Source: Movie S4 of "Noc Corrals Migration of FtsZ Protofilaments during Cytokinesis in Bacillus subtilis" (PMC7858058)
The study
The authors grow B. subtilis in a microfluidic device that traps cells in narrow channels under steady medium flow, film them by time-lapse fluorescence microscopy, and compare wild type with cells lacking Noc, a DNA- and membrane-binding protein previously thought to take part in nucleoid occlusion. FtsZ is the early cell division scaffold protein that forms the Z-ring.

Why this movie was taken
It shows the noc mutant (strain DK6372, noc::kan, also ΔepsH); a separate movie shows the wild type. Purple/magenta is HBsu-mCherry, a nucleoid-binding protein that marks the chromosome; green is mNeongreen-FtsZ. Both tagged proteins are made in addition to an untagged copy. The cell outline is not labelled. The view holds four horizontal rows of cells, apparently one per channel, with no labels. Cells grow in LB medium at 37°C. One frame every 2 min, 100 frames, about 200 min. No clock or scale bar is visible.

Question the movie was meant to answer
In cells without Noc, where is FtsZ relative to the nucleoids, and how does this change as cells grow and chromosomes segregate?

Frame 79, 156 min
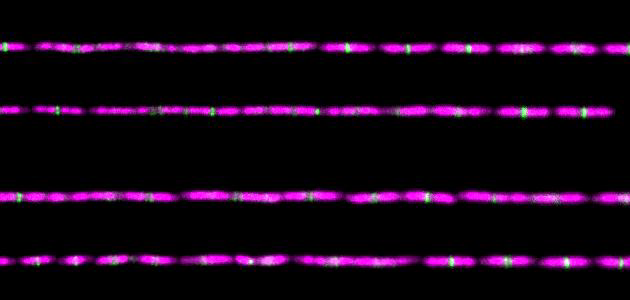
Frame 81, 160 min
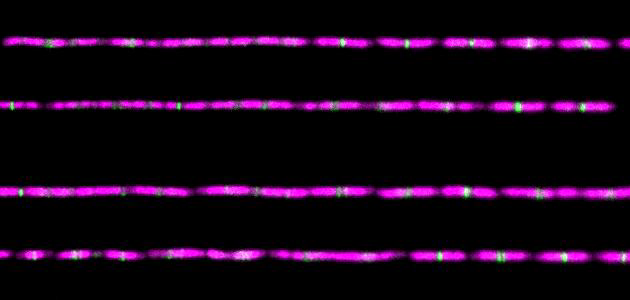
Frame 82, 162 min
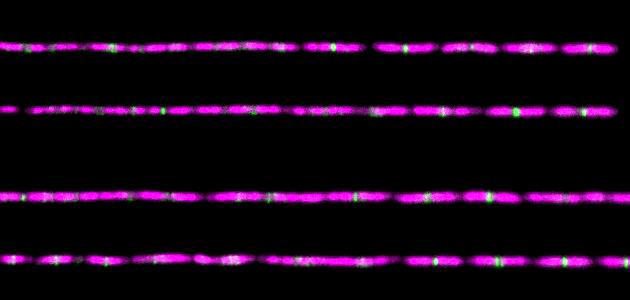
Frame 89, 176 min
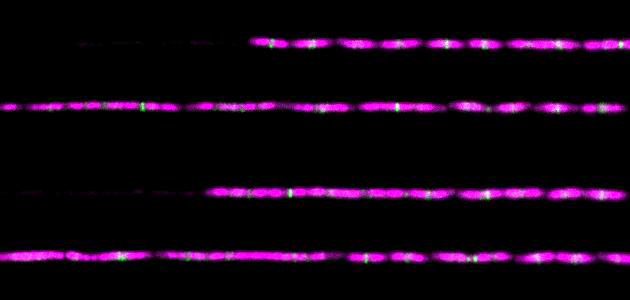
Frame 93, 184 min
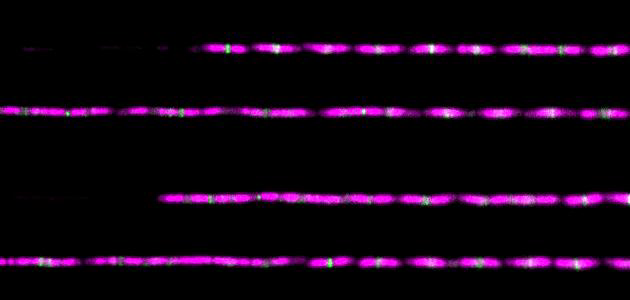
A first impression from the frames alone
Death goes through an intermediate in which the filament shrinks and its nucleoids and rings lose their pattern before the contents leave. Seen: at 168 min the stretch is narrower and retracted from its neighbour, yet still carries strong HBsu signal. The lobes have merged into an even line and the FtsZ bands have mostly gone. Loss of nearly all signal follows. Inference: turgor and membrane energy probably failed first, with nucleoid relaxation (or HBsu release) and FtsZ disassembly, and envelope rupture came after. That differs from one-step explosive lysis. The missing internal dark lines suggest few or no finished septa inside. The retraction could give a rough measure of turgor strain, if the stretch was not simply moved by flow.

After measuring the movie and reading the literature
Dying bacterial filaments shorten before losing their contents
In two of the four channels of this movie a long stretch of bacteria abruptly pulled back while still bright (measurably about a tenth shorter in one of them), lost nearly half its fluorescence two minutes later, and was almost empty two minutes after that.

The intermediate described by the first reader is real and occurs in two of the four channels. In channel 1 the left stretch is normal at 166 min. At 168 min its end has pulled back about 50 pixels from its neighbour while HBsu is still at 105% of the previous frame; it then falls to 60% and 2%. Channel 3 runs the same course one frame later: 106%, 55%, 6%.

Whether this is shortening or sliding needed a test. In channel 3 the whole pattern fits a length factor of 0.88 by HBsu and 0.91 by FtsZ, better than any unrelated window, and a rigid shift fits badly (r=0.33 and 0.27). Growing cells give 1.044 per frame, and none of 391 control fits fell below 1.00. Channel 1 is weaker: FtsZ gives 0.91, but its HBsu pattern matches at no scale, and some slip is possible. Fits to half of a stretch were often ambiguous. So shortening is clear in one of two events and supported in the other.

The emptied stretch in channel 1 was not washed away. Faint remains lay still until the survivors reached the place where the tip had stopped, then were pushed along. Something solid stayed behind.

Several details did not hold. Channel 1 is only about 6% narrower at the first frame, and channel 3 hardly at all. FtsZ bands fade in channel 1 but persist in channel 3. Red is saturated, so a modest early loss could be hidden.

The simplest account is that turgor fell, the stretched wall recoiled, and large contents drained over the next minutes. The visible order supports this; turgor itself was not measured. Failure of membrane energy before rupture is untested, because a small hole would look the same. The trigger is unknown. Two left-hand stretches dying 2 min apart, one in a channel whose flow had reversed as if blocked, hint at a shared local cause, but two events cannot prove it. Prophage lysis is equally open.

None of five other movies showed the intermediate, but no comparable long dying stretch was recognised there, so this says little. The source paper discusses no deaths, and its figures of this experiment show growing cells. Published work already describes B. subtilis ghosts with largely intact walls and E. coli that leak rather than burst. This is a further case of a known kind of death, useful mainly as a prompt for faster imaging.

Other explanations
1. Rigid slip or flushing by flow. For: channel 2 at frames 70-71 may show outgoing cells slipping ~75 px; channel 1's jump may include slip. Against: scale 1.00 gives r=0.33/0.27 in channel 3 and 0.40 (FtsZ) in channel 1; residue stays in place. About 10% as the whole account; some slip in channel 1 ~40%.
2. End cell emptied in one step, so the pull-back is only apparent. Against: residue does not move until survivors reach the new tip; channel 3 landmarks move together. About 5%.
3. Prophage holin/endolysin lysis as the trigger: fits lasting shells, nothing in the movie identifies it. About 25%.
4. Shared local mechanical, pressure, jam or light trigger. For: both stretches lie at the left and die 2 min apart; channel 3's outflow had reversed from about frame 57 as if its exit was blocked; channel 1's outward motion slowed at frames 82-84; the device has pneumatic valves. Against: rows 2 and 4 unaffected; only two events. About 40%.
5. Membrane depolarisation first, dispersing FtsZ. For: channel 1 bands fade. Against: channel 3 bands persist. About 15%.
6. Display or focus artefact: neighbours and other rows unchanged. Under 3%.

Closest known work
Nearest: PMC5589764 (opened at passages). B. subtilis PBSX endolysin makes holes in the wall; cells lose contents but leave largely intact peptidoglycan ghosts. Same: contents lost, shell stays. Differs: induced prophage; no length recoil in the passages read. Left as new: only the timed order of shortening while bright, then draining, in 2 untreated events.
PMC3869158 (opened at passages): E. coli lacking mechanosensitive channels after hypo-osmotic shock; some leak GFP over 10-20 s, others burst in under 200 ms. Same: graded versus explosive loss. Differs: organism, trigger, speed.
PMC8372035 (opened at passages): beta-lactam lysis of E. coli filaments by bulging and swelling. Differs: no bulge seen here.
PMC7078482 (opened at passages): same laboratory's microfluidic FtsZ study; no lysis described in what was read.
PMC13729185 (opened at passages): small non-growing ytr-mutant B. subtilis cells that later lyse. Differs: a lasting state, not a sudden recoil.

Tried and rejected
First intensity measure cut the row off and was discarded. HBsu matching failed in channel 1 at 84->85 (null level); fits across half-drained frames hit search limits or low r and were not used. Half-window fits were ambiguous in 3 of 6: channel 1 FtsZ left, channel 3 HBsu right and FtsZ left. Channel 2's gap at frame 71 fits a ~75 px slip as well as a lysis and is not counted. Green rose 27-62% at contraction; not interpreted because the display floor is clipped. 'Few septa' from missing dark lines rejected: HBsu does not mark septa and channel 3 kept a constriction at x~24. 'Upstream' is unsupported: cells flow outward both ways from a still point. Movie S6 frame 64 coincides with an abrupt brightness change and was not used.

